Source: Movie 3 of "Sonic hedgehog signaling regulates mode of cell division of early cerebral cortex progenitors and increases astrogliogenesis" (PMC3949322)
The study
The authors culture cells from the dorsal telencephalon of embryonic day 13 mice, containing both progenitors and post-mitotic neurons. They add SHH, the pathway inhibitor cyclopamine, or ethanol as control, and follow the cells by time-lapse microscopy for up to 7 days.

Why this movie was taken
It is the SHH-treated culture (5 nM in the methods), one of three matching movies with control and cyclopamine. Cells come from Tau-GFP mice; GFP (green, panel 1, left) reports neuronal differentiation. A retrovirus carrying red fluorescent protein (RFP; red, panel 2, right) enters the genome only of dividing cells, so it marks progenitors and their descendants. The panels appear to show the same field. Imaging was every 4 or 5 min (the paper gives both), but this file has only 22 frames. A clock is printed at top left, but its beginning is hidden, so the day and total span are unsure. No scale is given.

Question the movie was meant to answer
How do the numbers of RFP-labelled and Tau-GFP-labelled cells behave over days in culture with added SHH?

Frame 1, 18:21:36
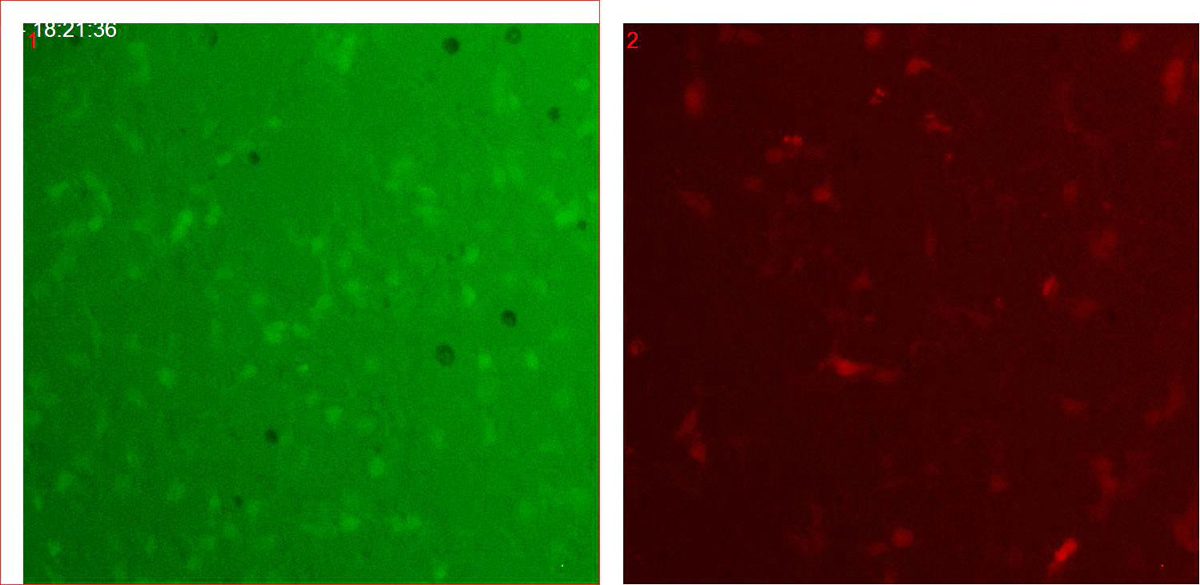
This culture mixes cortical progenitors, which can divide again or produce neurons, with neurons that have already left the cell cycle. In canonical signalling, SHH binds Patched and releases Smoothened, which activates Gli transcription factors; in many neural progenitors this favours cycle genes such as cyclin D1. Cyclopamine blocks Smoothened. The experiment asks how added SHH shifts the balance between making more progenitors, making neurons and losing cells.

The two reporters read different things. Tau-GFP reports neuronal differentiation now, whereas RFP records ancestry: the retrovirus integrates when the nuclear envelope breaks down at mitosis, and daughters inherit it, so an RFP cell may be a progenitor or its neuronal offspring.

Both populations are already present. Many small Tau-GFP cell bodies are scattered through the field, mostly dim with few clear processes, so neuronal differentiation has begun, though high background may hide fine neurites. The RFP cells are sparser and vary in brightness, probably through differences in viral expression, time since infection and focus. In the close-up, one bright RFP cell extends a process beside a dimmer neighbour; they could be sisters, but no division has been seen. Small RFP specks elsewhere may be fragments of dying cells. This frame is a baseline and cannot yet show an SHH effect.

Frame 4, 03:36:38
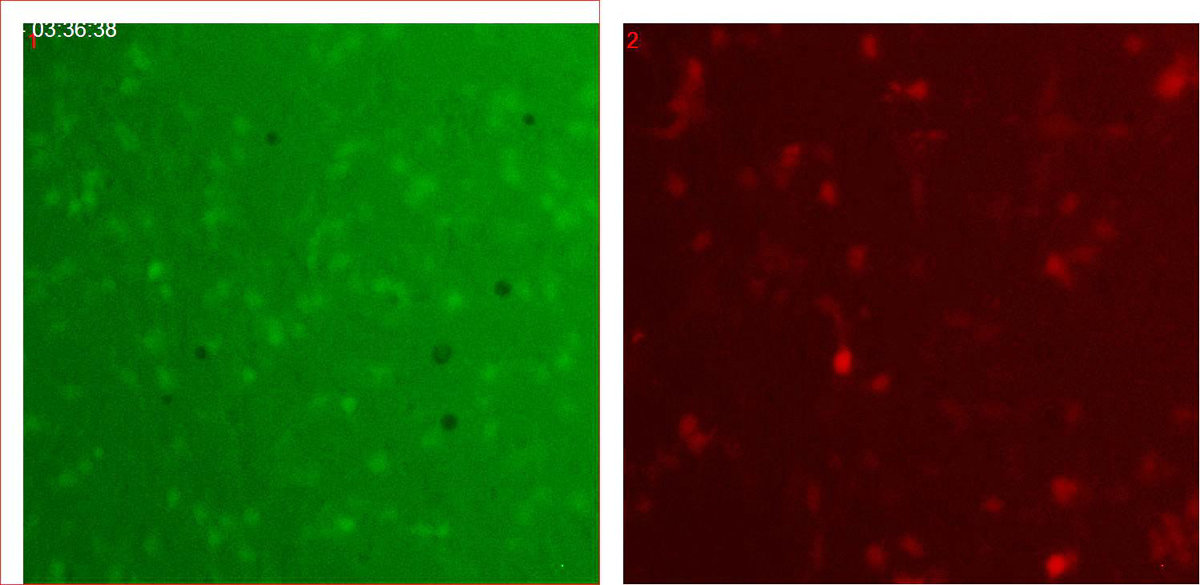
Over about nine hours, the RFP-labelled lineages remodel and accumulate reporter, while the Tau-GFP population shows no clear net gain or loss. The bright central RFP cell draws in its elongated body, becomes compact, then sends a process away from its old neighbour. Actin and microtubule rearrangement probably drives this, and the rounding alone does not prove mitosis. Its total RFP nearly doubles meanwhile, probably through continuing expression from the integrated virus, and several other RFP cells also look brighter and more compact, though focus could contribute.

No division is convincing yet. In the close-up, one dim, arch-shaped RFP cell becomes a two-lobed body and then a single compact, brighter one, so the lobes were a passing shape rather than two daughters. At the lower edge, two RFP bodies meet in a forked, process-bearing form and then separate as two rounded cells, but two bodies were already there in the first frame, so neighbours touching and parting explain it as well.

I earlier suggested that the RFP specks were dying-cell fragments; at least one cluster now overlies a persisting, shape-changing cell, so internal vesicles or engulfed debris are also possible. An effect of SHH cannot be separated from normal culture behaviour here.

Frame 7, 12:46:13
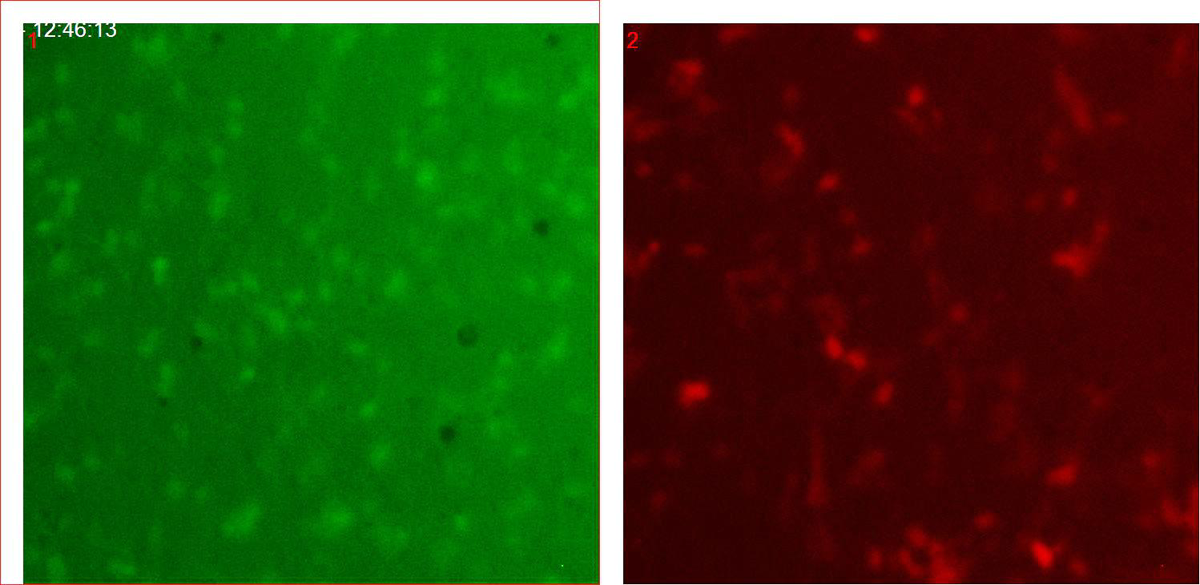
The bright central RFP cell now gives the best candidate yet for a progenitor division. It stays a single body for about six hours, broadens with a thin process still attached, and within the next three hours is replaced by two smaller, similarly bright bodies in contact. Together the two carry about as much RFP as the single body did, as expected if one cytoplasm was shared out and no outside cell joined. Its old neighbour remains separate throughout, so it is not one of the pair. Mitosis would also pass the provirus to both daughters, enlarging the clone. Cytokinesis itself falls between frames, so a hidden second cell sliding out is still possible.

The dim patch on this cell's other side persists as a diffuse body, so the process I described earlier may partly have been another cell.

Another RFP cell nearby elongates, then shortens and broadens, and more RFP bodies gather near the lower edge, through division, migration or both. Toward the upper margin a large, dim, branched RFP cell becomes plain, perhaps a spread progenitor or glial cell. Tau-GFP bodies stand out more often at 06:39 and 09:43 than in the first frame, by roughly half, so neurons are probably switching on or accumulating the reporter; softer focus at 03:36 and 12:46 hides this. Division fits SHH's mitogenic role, but does not demonstrate it.

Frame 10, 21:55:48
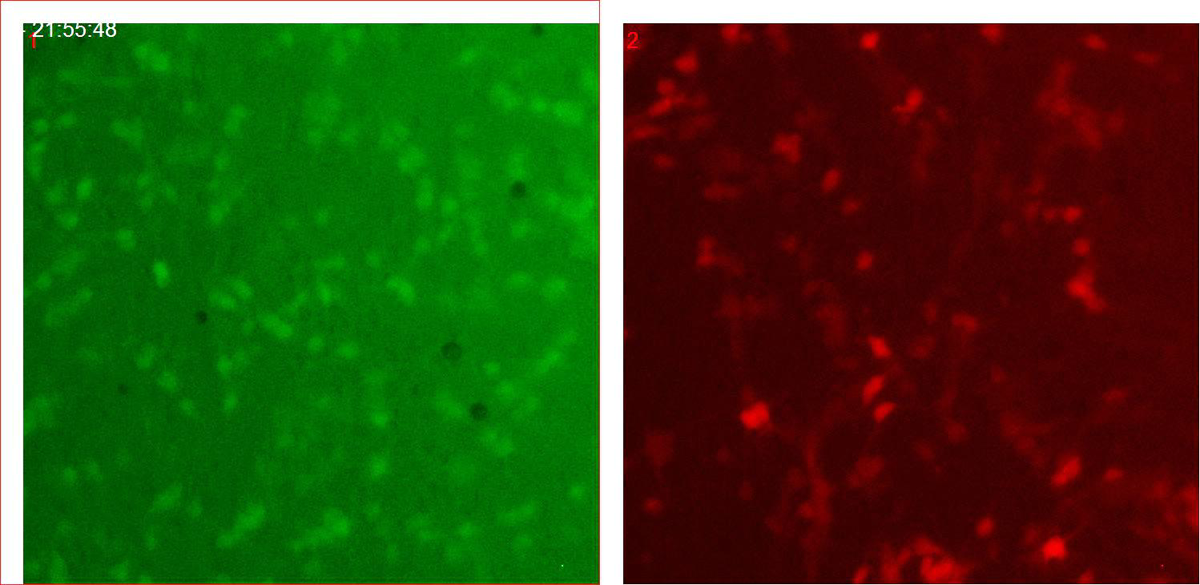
The probable daughters of the bright central RFP progenitor now behave as two independent, motile cells. They stay in contact for at least three hours, then one stretches into a thin, curved body still touching the other. By the end both are compact and apart, and the stretched cell has probably moved beside the old neighbour, which stays near its place and remains the dimmest of the three. Adhesion and actomyosin traction probably drive this, as in other migrating neural cells. Both survive about nine hours as bright, whole cells, which argues against an apoptotic cell breaking up, but does not prove shared parentage or reveal whether they are progenitors or neurons.

The bright RFP cell beside this group moves in bursts: most of its advance, more than one body length, falls within one three-hour step, with smaller moves before and after. It puts out short processes and does not divide. Further away, an elongated RFP cell is followed by two small adjoining bodies, a weaker division candidate.

The RFP population as a whole expands: distinct bodies outnumber those at 09:43, a frame of similar sharpness, by about a third. Division, arrival and cells brightening into view could all contribute. Tau-GFP bodies look sharper across the whole field at once, and against 09:43 they rise only slightly, so refocusing explains most of that change. Without the control, none of this can be credited to SHH.

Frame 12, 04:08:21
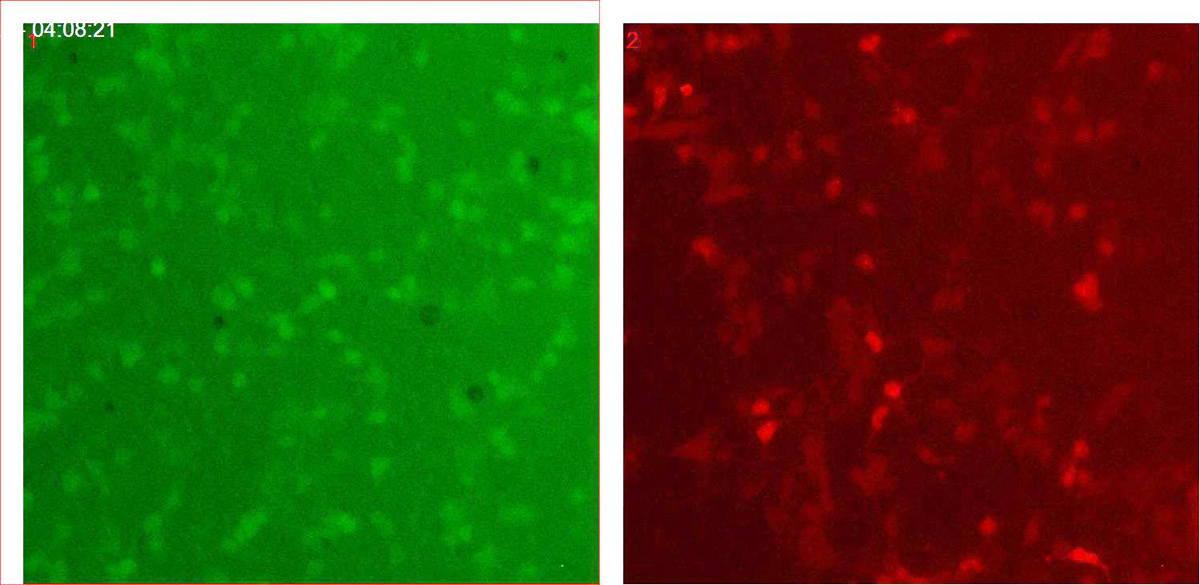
A second RFP lineage now gives a division candidate. To the side of the earlier trio, one broad, bright body lengthens into a two-lobed form over about three hours, then becomes two similarly bright cells that have separated three hours later. The sequence fits cytokinesis followed by daughters pulling apart, although the broad body could already have been two touching cells. Nearer the lower edge, another RFP body lengthens and gives way to two unequal bodies, a weaker candidate.

Within the trio, one cell stretches away from its partner, then rounds at the far end. This resembles the stepwise movement of migrating neural cells; rounding could also precede mitosis.

More large, flat, dim RFP cells can be made out. They are not a new cell type: the branched cell toward the upper margin has been visible since about 06:39 the previous day. They may be spread progenitors or glia. Background in both reporters jumps between 00:59 and 04:08, as an imaging change would cause, so dim cells appearing now need not be newly born. The lower-edge cluster thins through exit, death or defocus, so division need not mean net gain. Tau-GFP cells show no clear net change.

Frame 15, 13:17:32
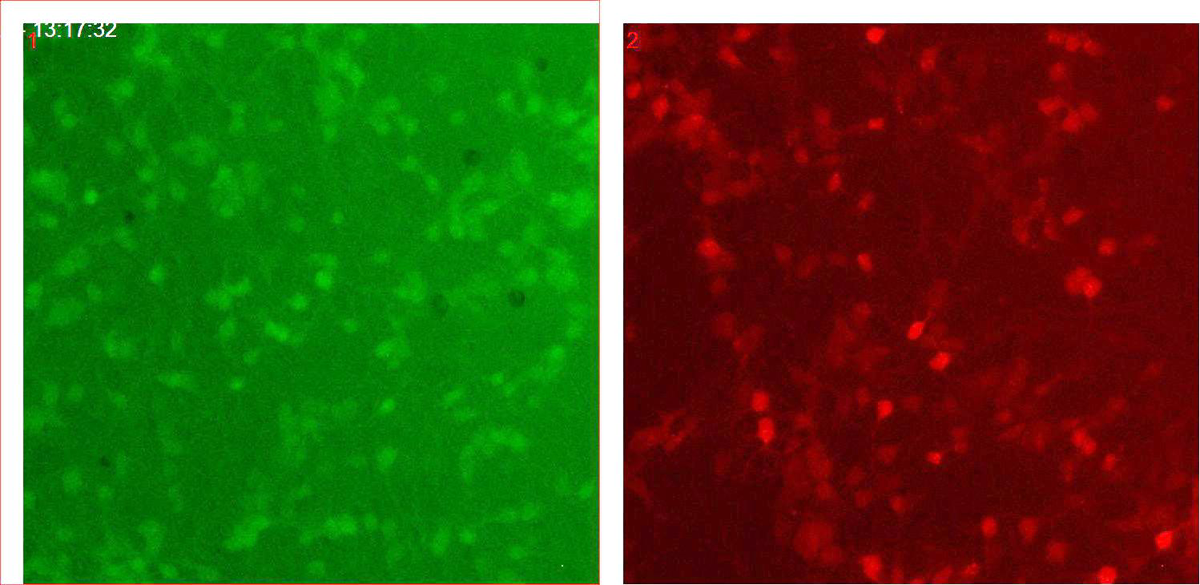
The probable sisters of the central RFP trio now migrate together, leaving the old neighbour behind. The two travel side by side for about two body lengths in nine hours, while the third cell, most likely that neighbour, hardly moves. The leaders put out several short processes, then one is drawn into a slim body with a process pointing ahead. This exploratory branching before polarising probably reflects actin-driven protrusion giving way to a microtubule-supported leading process. The third cell keeps a thin trailing process.

The side pair stays together for nine hours, and one cell grows fine, branched processes. Neither pair shows clear Tau-GFP at matching positions, and across the field RFP and Tau-GFP bodies coincide no more often than chance overlap predicts. Most of these lineage cells could therefore still be progenitors, although high background could hide weak expression. None of these five cells visibly divides.

Elsewhere, a bright RFP body becomes a lobed cluster, possibly another division, and more compact RFP bodies appear toward the upper margin. Survival and division could now be expanding the lineage, but migration and continuing reporter expression could also contribute. Tau-GFP bodies look more grouped, and between 07:11 and 13:17, at similar focus, distinct ones rise by about a fifth. New neuronal differentiation would do this, as would brightening of neurons already present.

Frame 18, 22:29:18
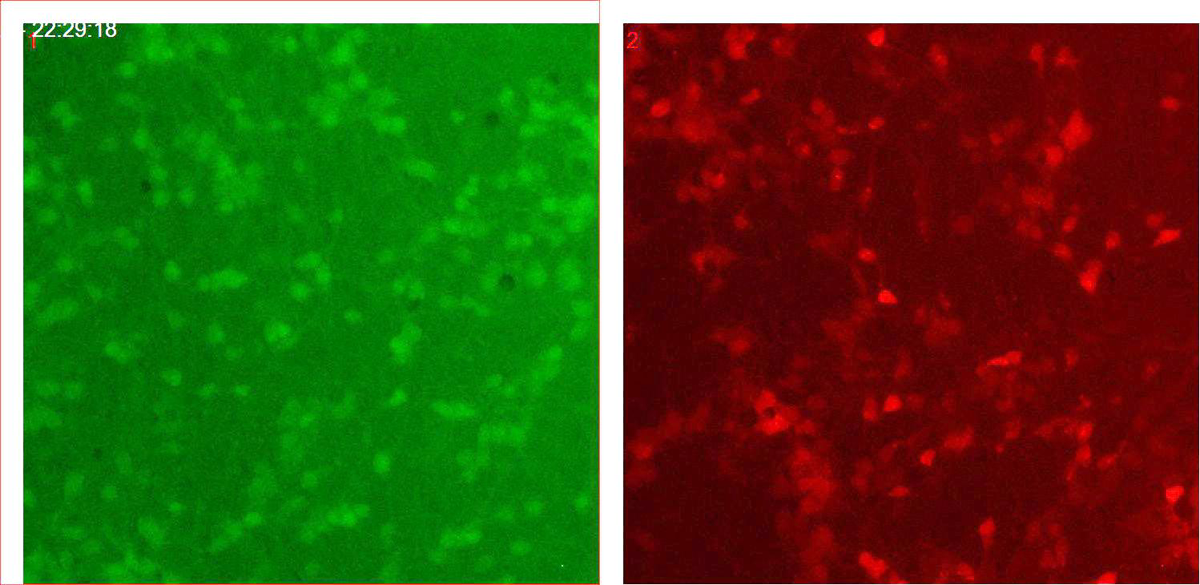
The two migrating RFP cells of the central trio, probable sisters or near relatives, now part company, so their shared course was not a lasting commitment. One stretches, bends a curved process sideways, then becomes compact further along that side with a thin process still attached. Its partner elongates and moves the opposite way for about six hours, then stalls and draws out a process back toward where it came from. Such turning probably reflects one protrusion being stabilised by adhesion and microtubules while others retract. Neither visibly divides, and the third cell stays almost in place.

The side pair ends within a tight group of RFP bodies around a dark, rounded gap, either an unlabelled cell or a vacuole. New division and arriving neighbours would look alike here. The lobed cluster I suggested might be dividing loosens into several bodies, so it was probably multicellular.

Dim RFP bodies seem more numerous, consistent with lineage expansion but also with reporter accumulation or focus. Tau-GFP cells show no clear net change, so neuronal output remains unresolved.

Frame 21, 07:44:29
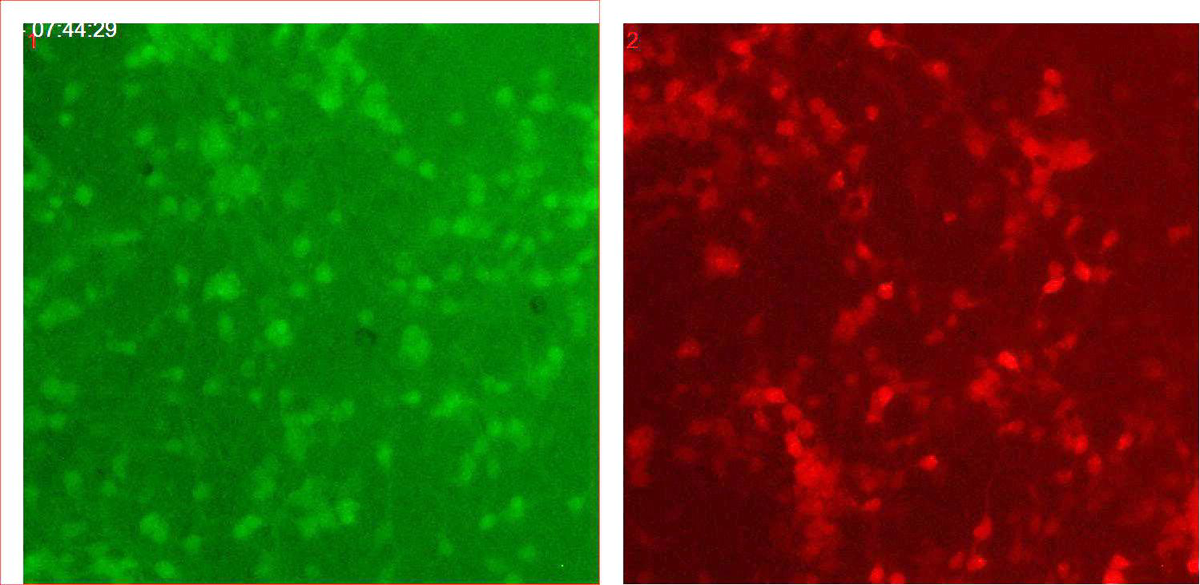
The RFP lineages are now settling into contact groups rather than visibly multiplying. Near the lower edge, the group I described around a dark gap loses the gap and resolves into a chain of rounded RFP bodies leading into a dense, bright mass. Cadherin or NCAM adhesion probably holds such groups together; local division could add cells, but none can be followed here. The Tau-GFP cells also form several rounder clumps, without a clear gain in number, so neurons are probably aggregating too.

Among the central migrants, one bright RFP cell rounds, loses its process toward a neighbour and hardly moves for about six hours. Rounding that long without two daughters suggests paused migration rather than mitosis. Another shortens from a slim body to a compact one. Nearby, a spindle-shaped RFP cell appears to advance, then return beside a neighbour with a thin process trailing, though two cells could have exchanged places.

The RFP signal brightens, but reporter accumulation and focus could explain this without more cells.

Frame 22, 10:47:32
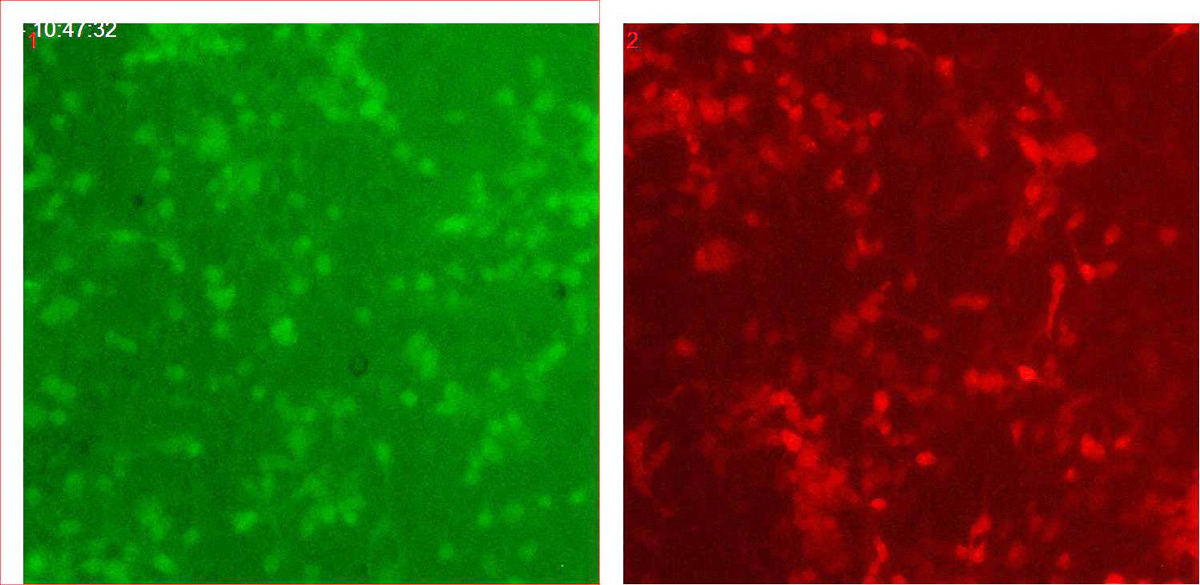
RFP-lineage cells leave the compact state and polarise again, so the settling I described was partly a pause. The spindle-shaped cell beside its neighbour lengthens greatly, its body at one end and a thick, tapering process directed away from the neighbourhood. Microtubules probably support this extension, with dynein and actomyosin drawing the nucleus and body along if it advances; that movement is not yet visible. Dim Tau-GFP bodies lie close to its body end, but they were already in nearly the same places while the RFP cell shifted, so they are probably neighbours beneath or beside it. It could be a progenitor or a young neuron.

In the central group, the bright rounded cell is no longer recognisable. A dimmer body now lies nearby, joined to the group by a fine process, possibly the same cell after migrating, or another reaching back. Neither offers evidence of division.

The chain near the lower edge becomes less beaded and more process-rich while its dense mass persists, suggesting flexible adhesion. Tau-GFP cells shift among clumps without a clear net change.

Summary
The culture mixes dividing cortical progenitors with neurons. The retroviral RFP marks dividing cells and all their descendants, while Tau-GFP reports neuronal differentiation. SHH normally relieves Patched's block on Smoothened and, through Gli factors, can favour cycling; it is mitogenic for neocortical progenitors in other work (PMC3040755).

The clock spans about 64 hours; the companion movies print the same times with day numbers 0 to 3. At 18:21 RFP cells are sparse and Tau-GFP cells scattered and dim. By 12:46 the next day, one bright RFP progenitor has probably divided, and its likely daughters then move independently. By 04:08 a second RFP lineage gives a similar candidate division. Through 22:29, RFP cells migrate, pause, turn and part. From 22:29 to 10:47 they gather into dense groups, while some extend long processes again. Tau-GFP cells become more numerous, clustered and brighter. Division probably supplies new RFP cells, migration and adhesion redistribute them, and reporter accumulation makes older lineages easier to see.

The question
Both populations increase, RFP more steeply. Distinct RFP bodies rise about 2.3-fold between 18:21 and 00:59 on day 2, and another 1.5-fold from 04:08 to the end; Tau-GFP bodies rise about 1.7-fold and then 1.4-fold. An imaging change separates the two periods, and brightening cells and focus inflate the counts. The candidate divisions support real RFP expansion, and the Tau-GFP rise suggests continuing neuronal output that step-by-step comparison largely hid.

The control also expands: RFP about 1.6-fold then 1.35-fold, Tau-GFP about 1.6-fold before levelling off. Growth itself is therefore not an SHH effect, though RFP grows somewhat more here. With cyclopamine, RFP rises at first, and both signals decline late, suggesting poorer survival. One field per condition, with different display levels, cannot establish a treatment effect.

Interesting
First, the probable RFP sisters touch for hours, travel together away from their old neighbour by 13:17, then part by 22:29. This could reflect different fates or only local adhesion. I am moderately sure of the behaviour and less sure of kinship. Track every original frame, then stain for Sox2, Tbr2 and βIII-tubulin.

Second, RFP bodies coincide with Tau-GFP bodies about a third less often than chance up to 16:20 on day 2, and about as often as chance thereafter. Most labelled lineages may first be undifferentiated, with some later becoming neurons, but crowding alone could produce late overlap. The densest RFP groups at 10:47 do not measurably avoid Tau-GFP, so sorting is not supported. Confidence is low to moderate, because background hides weak GFP. Follow single RFP cells for Tau-GFP onset by confocal imaging.

Third, large, flat, dim RFP cells are visible from at least 06:39 on day 1, and a similar cell is present in the control's first frame. They may be spread progenitors or early glia that support migrating cells, and they are not specific to SHH. Stain for nestin, BLBP, GFAP and Olig2, and compare their frequency with cyclopamine.

